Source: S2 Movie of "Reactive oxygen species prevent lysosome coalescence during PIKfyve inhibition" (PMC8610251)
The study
The authors expose cultured cells to agents that raise ROS, with or without blocking the lipid kinase PIKfyve, and examine lysosome size, number, movement and fusion, as well as the cytoskeleton.

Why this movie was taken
It is one of a set comparing lysosome motility in RAW 264.7 mouse macrophages given vehicle, one of several ROS agents, or nocodazole. These cells received 1 mM hydrogen peroxide (H2O2) for 40 min; the caption lists no PIKfyve inhibitor. Lysosomes (here including late endosomes and endolysosomes) were pre-loaded with Lucifer yellow, a fluid-phase dye taken up for 2 h and chased for 1 h; it is shown in grey. Live spinning disc confocal, a single mid-cell plane, one frame about every 4 s for 3 min; printed clock 0:00:00 to 0:03:01.9. Scale bar 7 µm. Thin lines are overlaid from the first frame; they are probably tracks from the Imaris tracking software, but the caption does not explain them.

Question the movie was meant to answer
How do lysosomes move in macrophages exposed to H2O2, in speed, track length and displacement, compared with vehicle-treated cells?

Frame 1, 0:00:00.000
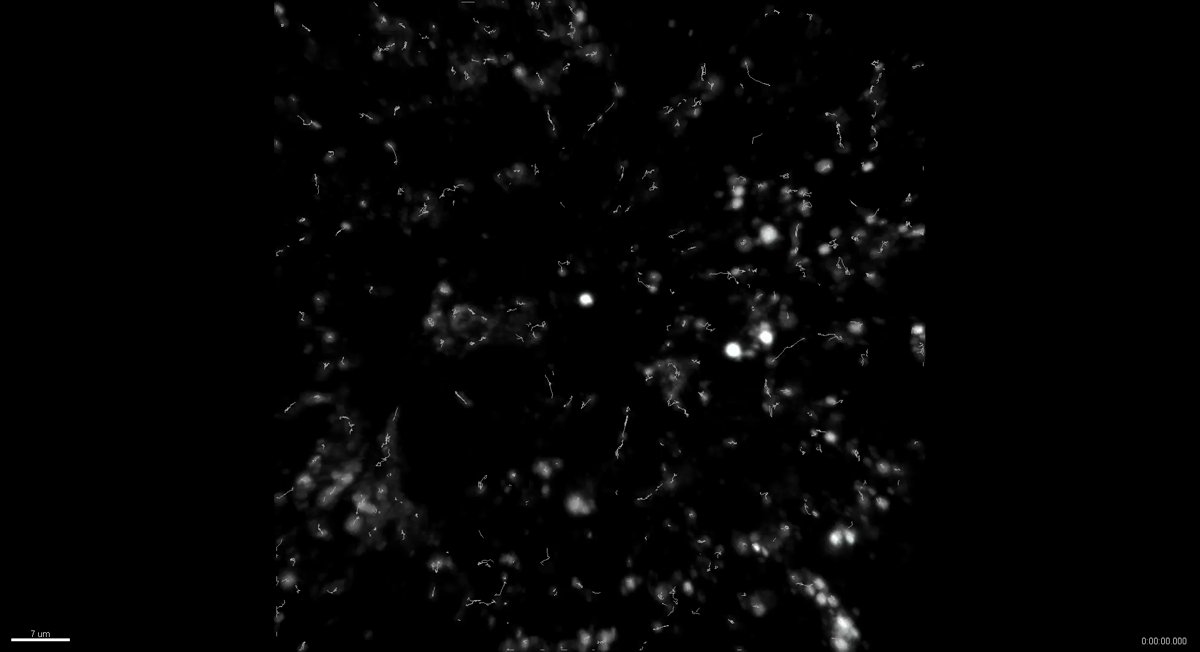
These macrophages have loaded their lysosomes with Lucifer yellow, which they drank in by fluid-phase endocytosis and delivered through endosomes into the degradative compartment. The dye marks lumenal contents, so a brighter lysosome holds more dye or lies closer to the focal plane; brightness does not report acidity or ROS. Lysosomes normally alternate between jiggling in place and directed runs along microtubules, with kinesins moving them outward and dynein inward. That traffic brings them together to fuse, exchange content and split. H2O2 could disturb it by oxidising motors, adaptors, tubulin or actin, or by draining ATP, and the movie tests how much movement remains.

After 40 min of peroxide, the cells still hold many separate, dye-retaining lysosomes, so there is no sign of wholesale dye release. They vary from faint small puncta to a few intense bodies over 1 µm across, some perhaps clustered lysosomes that the optics cannot separate. Cell borders and nuclei are unlabelled, so inward and outward cannot be assigned. If the lines are whole-movie tracks, they preview the behaviour: most are tangles of a micrometre or two, suggesting confined motion, while a few run fairly straight for about 4–6 µm, as expected of motor-driven transport. Whether this is slower than normal needs the vehicle cells.

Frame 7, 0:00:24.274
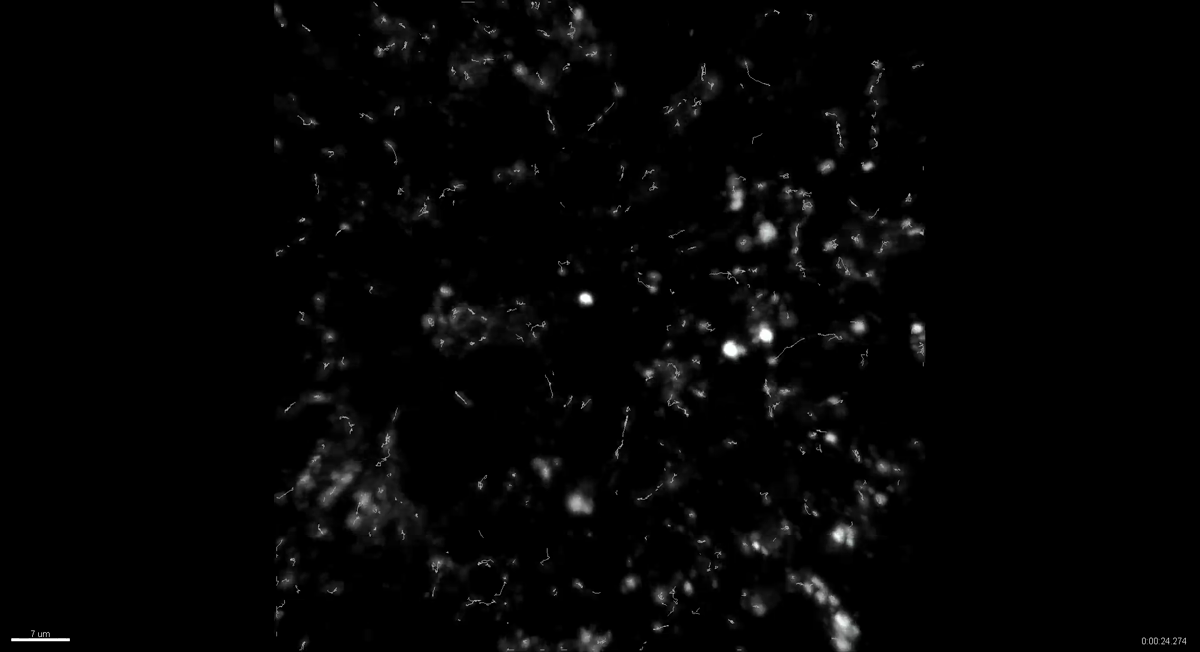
Over these 24 s the macrophages' lysosomes mostly jiggle within small territories, but one makes a directed shift. In a small cluster below and left of centre, a dye-rich lysosome leaves a dimmer neighbour and travels about 2.3 µm in its first 16 s, roughly 0.14 µm/s, fading as it goes, probably because it leaves the focal plane. Steady travel in one direction favours a motor pull over passive jostling, so peroxide has not stopped transport.

The largest, most dye-rich bodies shift by only about 0.1–0.35 µm. Large organelles meet more resistance in crowded cytoplasm, and they may be tethered or pulled by opposing motors, so their stillness alone does not point to peroxide damage. The dimmest puncta look frozen, but video compression can cause that.

Two small-scale contacts change. The small lysosome between the brightest pair closes on the left member, from about 2 µm to about 1.4 µm between centres. In the lower right, one of two neighbouring bright lysosomes loses its round outline and becomes a dimmer column of small lobes against its partner. That could be splitting, rearrangement of an unresolved cluster, or a focus change; neither case is evidence of fusion. The overlaid lines have not grown, which supports reading them as whole-movie tracks.

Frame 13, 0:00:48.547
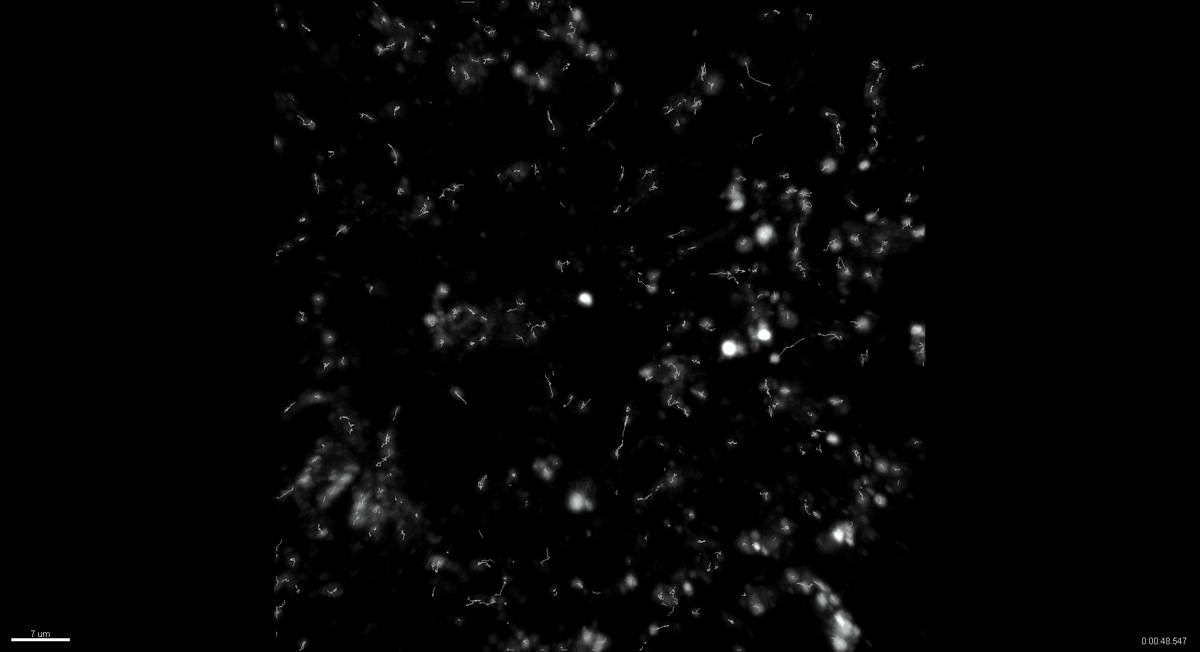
One macrophage lysosome now makes a short directed run, while most stay confined with drifts of a few tenths of a micrometre. The runner, at the upper left, sits still until about 0:36, then follows a smooth curve for about 1.6 µm in 12 s, with a fastest step near 0.2 µm/s, and it is still on that curve at the end. Starting suddenly and keeping one direction fits motors engaging. The speed is below the roughly 0.6 µm/s median of active lysosome runs in other cells sampled much faster (PMC3908945), though averaging over 4 s hides faster bursts and pauses.

The brightest bodies again move by only about 0.4 µm or less, and some smaller neighbours by roughly 0.4–0.6 µm. That net rate, about 0.02 µm/s, is far below a sustained microtubule run, although brief runs that reverse could be hidden between samples.

Another lysosome, at the bend of a long track, moves only about 0.4 µm. It probably waits before or after a run, as lysosomes do when motors detach or pull against each other. Among the closely packed bright lysosomes in the lower right, separate lobes persist, so contact without fusion remains possible. Whether peroxide causes this restraint still needs the vehicle comparison.

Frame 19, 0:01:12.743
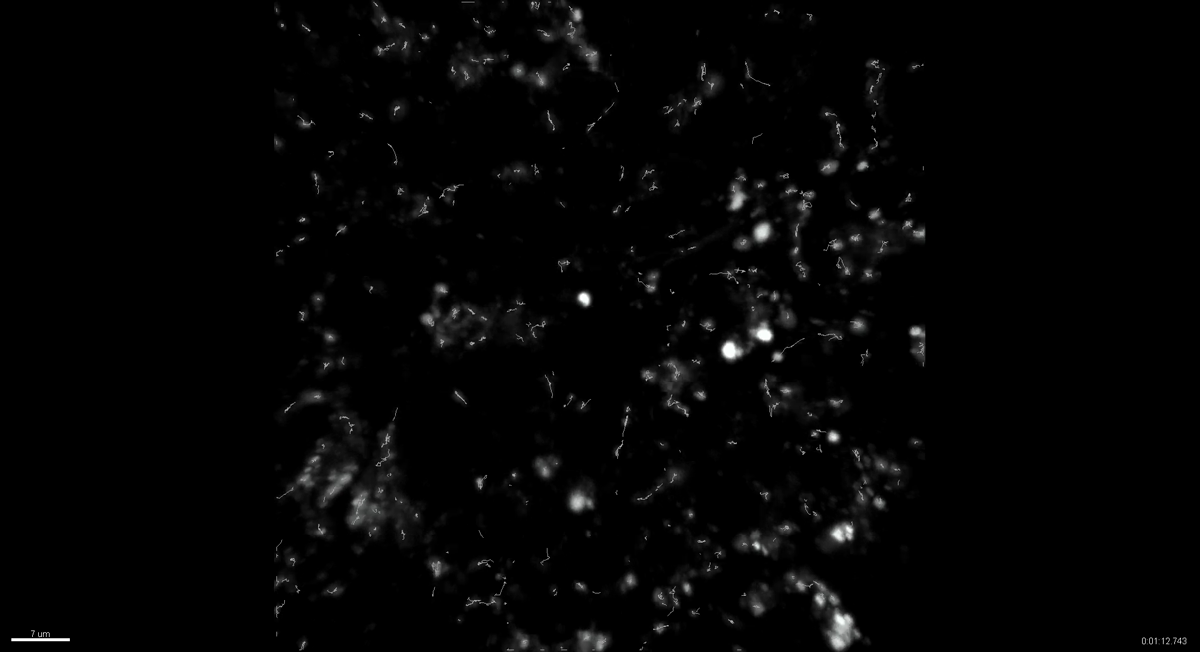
One lysosome now makes a run that is probably motor-driven, so peroxide has not abolished long-range transport in these macrophages. Starting at the bend of a long track in the upper middle, it creeps for one sample, then moves in successive steps of about 0.7–1.0 µm along a curve, and slows a little, to about 0.6 µm per step, as it approaches a brighter lysosome group. It covers roughly 4 µm in 24 s. Its fastest step, near 0.25 µm/s, is slower than the median of about 0.6 µm/s for active lysosome runs in other cells (PMC3908945), but each 4 s step averages over any pauses. Keeping one direction through six samples fits sustained motor pulling better than jostling. The curve skirts a rounded lysosome-free area, possibly a nucleus, but without labelled microtubules or cell borders I cannot say whether kinesin or dynein drives it. It reaches the group's vicinity, but fusion is not shown.

Most neighbours still jiggle in place. The two brightest lysosomes right of centre remain separate and almost stationary, so movement varies from one organelle to another. A dim ring-like group left of centre loses its clear outline, through either rearrangement or a focus change.

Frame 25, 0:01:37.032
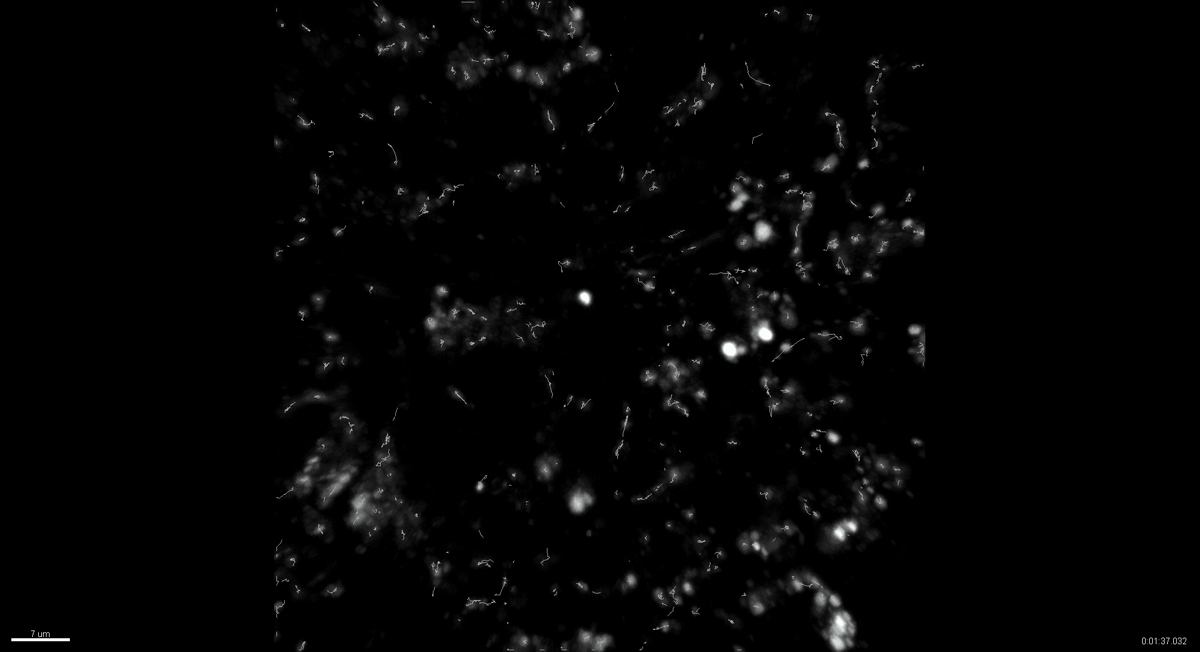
The running lysosome of these macrophages does not stop at the brighter group but passes beside it and keeps going, so directed transport is sustained for most of this interval. It covers a further 3.5 µm or so, in steps of about 0.7–0.9 µm until 1:29, then arrests by about 1:33 close to the lysosomes beyond the group and stays there. A near-constant pace of about 0.17–0.2 µm/s followed by abrupt arrest fits motors that detach or meet an obstacle or tether. Passing a lysosome group without staying shows that close approach need not lead to docking.

The small lysosome just below and beside the brightest pair also advances along its straight track, by roughly 1.4 µm. Its average of about 0.06 µm/s is slow for a free microtubule run. Weak or opposing motor pulls, local obstruction or a tether might explain this, and so might passive drift. The brightest pair stays separate and nearly still.

In the lower right, the two dye-rich lysosomes are again distinct rounded lobes, a little over 1.5 µm apart, the right-hand one having shifted past its earlier position. This argues against fusion: brief contact, rearrangement within a cluster or a focus change fits better.

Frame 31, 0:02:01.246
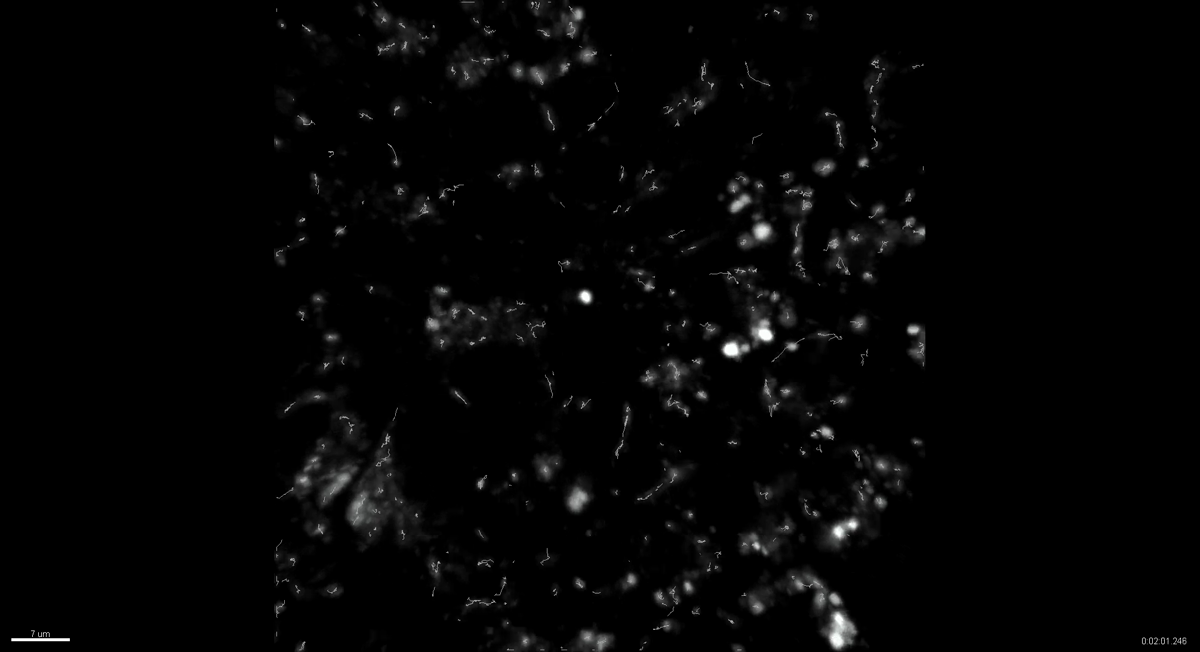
The macrophages' lysosomes mostly jiggle in place, but a dim one near the lower margin travels about 3 µm in 24 s, roughly 0.13 µm/s, in a nearly straight line. This is probably slow or interrupted motor transport, although drift with the surrounding cytoplasm is possible. The small lysosome below and beside the brightest pair also gains about 0.9 µm along its straight track, then halts in the last sample or two. Such uneven progress fits motors that pull weakly, oppose each other or are obstructed, though a tether is possible.

Movement still comes in bursts: a bright lysosome farther below stays nearly still, then shifts by roughly 0.9 µm in the last sample while its outline becomes less compact. A brief motor pull could do this, as could rearrangement within an unresolved cluster or a focus change.

The isolated bright lysosome and the brightest pair barely move. The small lysosome pressed against the left member of that pair now separates from it, to about 1.7 µm between centres, so their long contact was not fusion. The lower-right lobes remain distinct. In the lower left, a dark cleft between two dye-rich groups persists, perhaps a cell border or an unlabelled structure.

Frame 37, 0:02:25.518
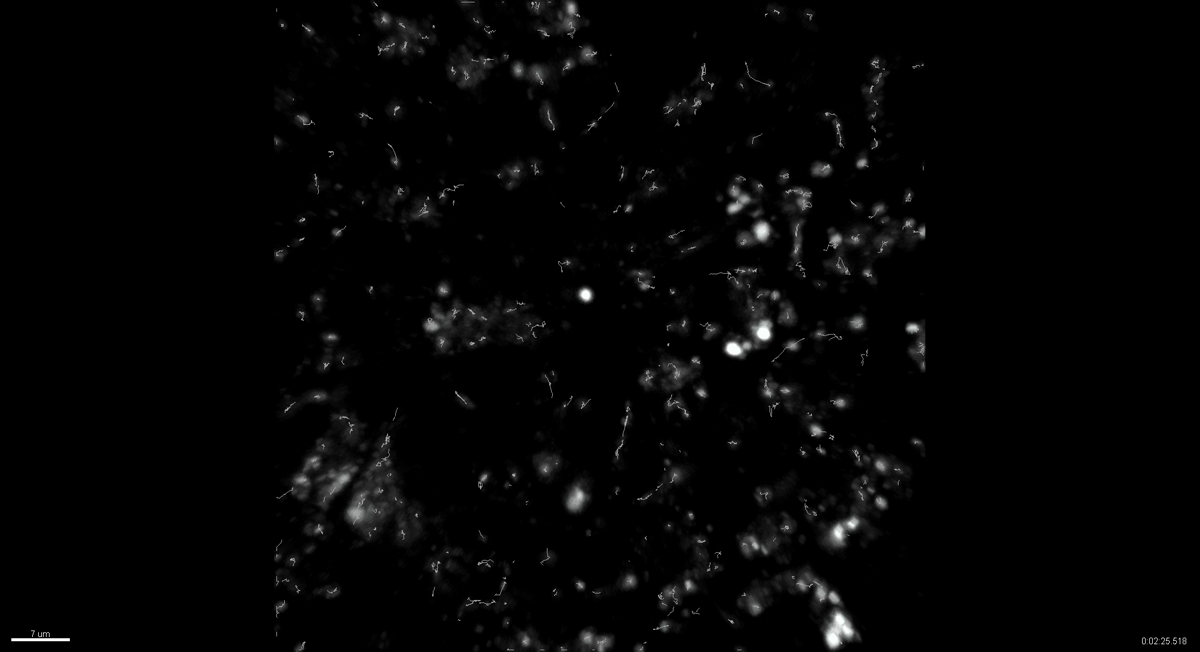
Confined movement still dominates in these macrophages, but one lysosome finishes a short, burst-like shift and appears to displace a neighbour. The bright lysosome that jumped near the end of the last interval travels roughly another 1 µm the same way, mostly within the first 8 s or so, then nearly stops. As it arrives beside a smaller lysosome, that neighbour moves away by about 2 µm over the interval. The larger organelle may have pushed it, or the two may ride separate motors or tracks; a piece splitting off is less likely, because the small lysosome was already there. Continued displacement followed by arrest fits a brief motor pull better than a focus change alone.

In the upper middle, a dim lysosome runs about 2 µm in 16 s, roughly 0.13 µm/s, up the lower end of the long track and reaches a lysosome parked there. Contact is apparent, fusion unproven.

The brightest pair draws about 0.4 µm closer but remains some 4 µm apart, with a smaller lysosome still visible between them. This slow approach could be weak motor pulling or movement of the surrounding cytoplasm, and it is not fusion. The small lysosome beside them makes little further progress. The lower-right lobes and the lower-left dark cleft both persist.

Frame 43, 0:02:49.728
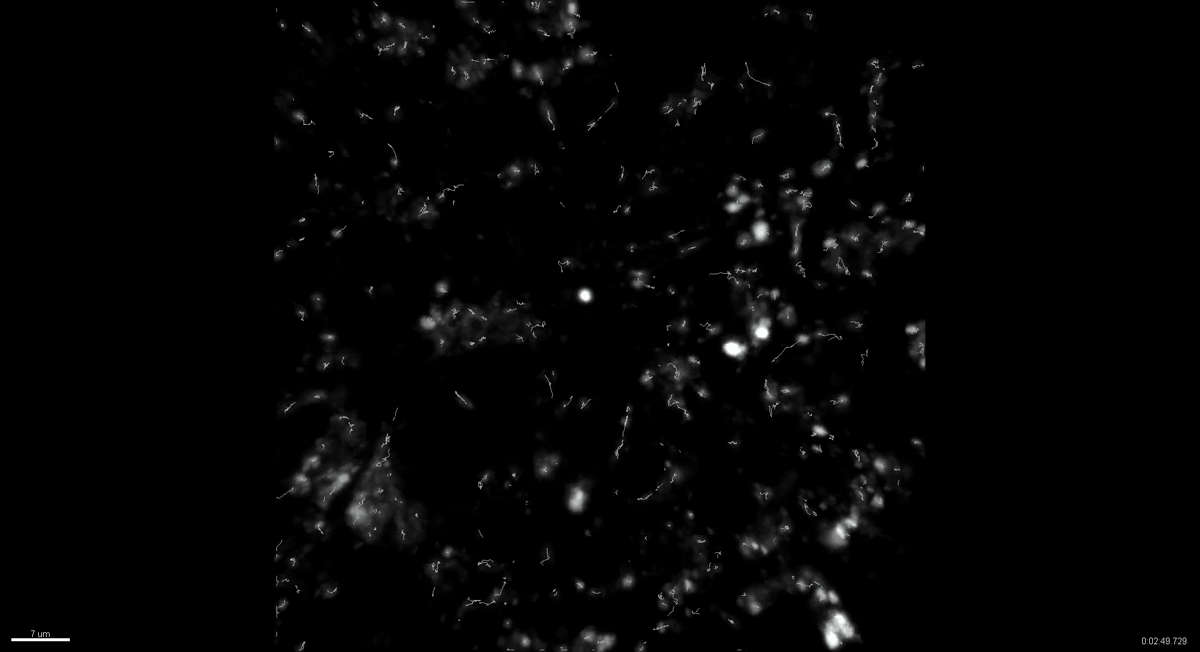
The small lysosome on the straight track beside the brightest pair moves again, so its long pause was reversible. It advances about 1.5 µm, mostly between 2:30 and 2:42, with a peak near 0.12 µm/s, and slows toward the end of the track. Pause, renewed travel in the same direction and another slowing fit intermittent motor pulling, although the speed is low for a free microtubule run and a moving tether remains possible.

The organelle lying between the brightest pair comes back into apparent contact with the much larger left member. It was a separate lobe at the start, then closes over roughly the first 12 s. By the end the two form a single elongated body, while the larger partner barely moves. They were pressed together earlier in the movie and came apart, so this looks like repeated contact. Docking is plausible, since tethering proteins and SNAREs normally bring lysosomes together before fusion, but the body has not rounded up and overlap below the optical resolution would look similar, so fusion and content mixing are unproven. The brightest pair itself remains separate.

Most other lysosomes still move within small territories, and the one that recently finished its burst stays nearly still.

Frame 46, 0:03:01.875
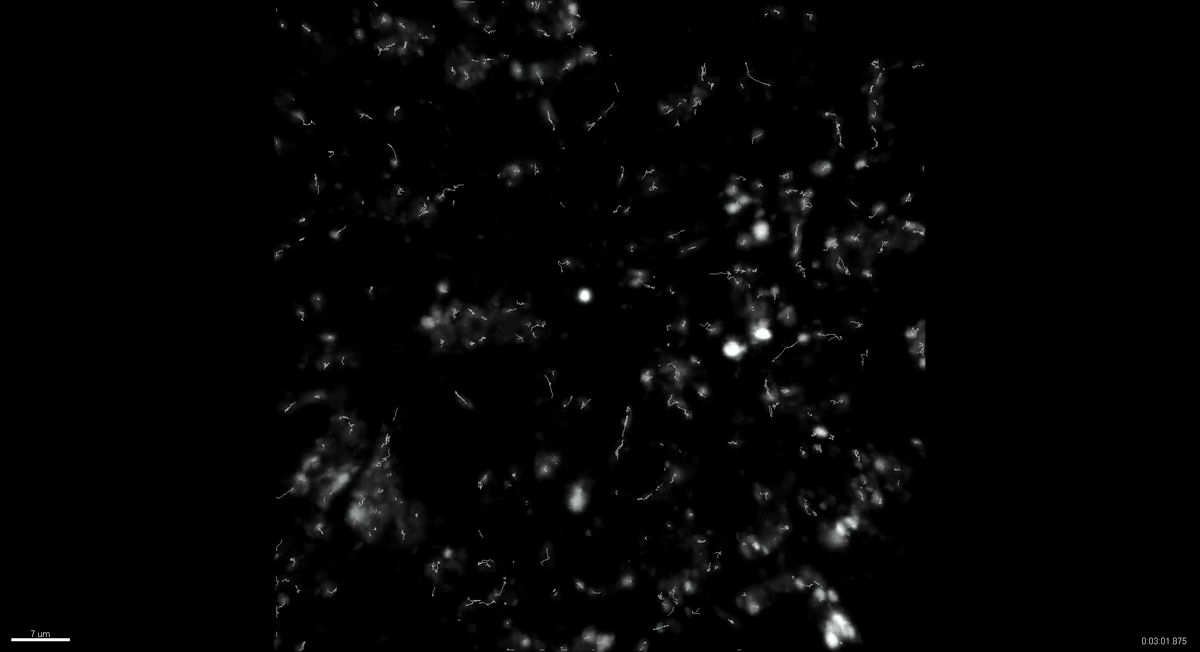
The macrophages' lysosomes remain largely confined over these last 12 s, with no long run that I can follow. The right member of the brightest pair barely changes position but goes from nearly round to a broader oval by the third sample, and keeps that shape in the last. It had a similar oval outline around 2:00–2:13 and then rounded up, so this is probably a reversible change: a dimmer neighbour moving against it, the organelle deforming or turning, or a slight focus shift. The left member still carries a small side lobe, so its contact with the smaller lysosome persists without clear rounding into one body. Docking remains possible and fusion unproven.

The lysosome on the straight track pauses after its recent advance, shifting only about 0.2 µm. Across the 3 min, peroxide-treated cells combine mostly restrained lysosomes with several intermittent runs of about 1.5–7 µm, so the transport machinery still works at least locally. That pattern is compatible with slowed transport, but only measured speeds and displacements pooled from vehicle and treated cells can show whether H2O2 caused it.

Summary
Macrophage lysosomes receive endocytosed fluid, here Lucifer yellow. Microtubule motors normally carry them between pauses, letting them meet, fuse and separate again. After 40 min in H2O2, these cells still hold many separate, dye-retaining lysosomes, and the population keeps its broad arrangement from 0:00 to 3:01. Most organelles jiggle within small territories, and the largest, brightest ones hardly move.

Travel is intermittent but recurs throughout. One lysosome leaves a cluster and covers about 2.3 µm by 0:16. Another follows a curve for about 1.6 µm between 0:36 and 0:48. The longest run lasts from about 0:48 to 1:33: a lysosome travels some 7 µm around a lysosome-free area, passes a brighter group and stops, peaking near 0.25 µm/s. Dimmer lysosomes run about 3 µm (1:37–2:01) and 2 µm (2:05–2:21). Between about 1:57 and 2:13 a bright lysosome shifts about 2 µm, and a smaller neighbour moves away as it arrives. A small lysosome creeps about 4.5 µm along a straight track beside the brightest pair, pausing and restarting. Another small lysosome touches the left member of that pair by 0:24, separates by 2:01 and touches it again by about 2:37. No fusion is demonstrated.

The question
The movie answers this partly. Under H2O2, tracked lysosomes typically move only about 0.3 µm net in 24 s, yet directed runs persist at about 0.1–0.25 µm/s. In the set's one vehicle movie, measured the same way, the typical value is about 0.45 µm, so the direction agrees with slowed motion. In neurons, H2O2 also slows vesicle transport (PMC3407799). But the nocodazole movie gives about 0.4 µm, so this measure alone does not isolate motor transport, and one movie per condition cannot establish an effect. Compression freezes dim lysosomes for many frames, and sampling every 4 s in one plane hides reversals, so path lengths are minimum estimates. The overlaid lines are probably whole-movie tracks: the straight one begins and ends where its lysosome does. However, the fastest part of the longest run carries no line, so the tracks shown may under-represent fast travel.

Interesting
1. The largest dye-rich lysosomes are among the stillest (0:00–3:01). I am fairly sure of these examples but not of a size rule: tracking only brighter lysosomes gave the same typical displacement. In other cells, enlarging lysosomes slowed their diffusion but not their active transport (PMC3908945). Size-resolved tracking in treated and vehicle cells would test it.

2. The lysosome on the straight track moves mainly from 1:12 to 1:57, pauses, then advances again from about 2:30 to 2:42, never much above 0.1 µm/s. Obstructed motors, cytoskeletal flow or a moving tether could explain this. I am sure of the movement and unsure of the mechanism. Faster imaging with labelled microtubules and actin, plus acute dynein or kinesin inhibition, would help.

3. The repeated contact between a small lysosome and its large partner could be docking, reversible fusion or simple overlap. Separation after more than a minute argues against complete fusion the first time. My confidence in docking is low. Two lumenal dyes loaded separately, a membrane marker and fast z-stacks would distinguish content mixing from overlap.

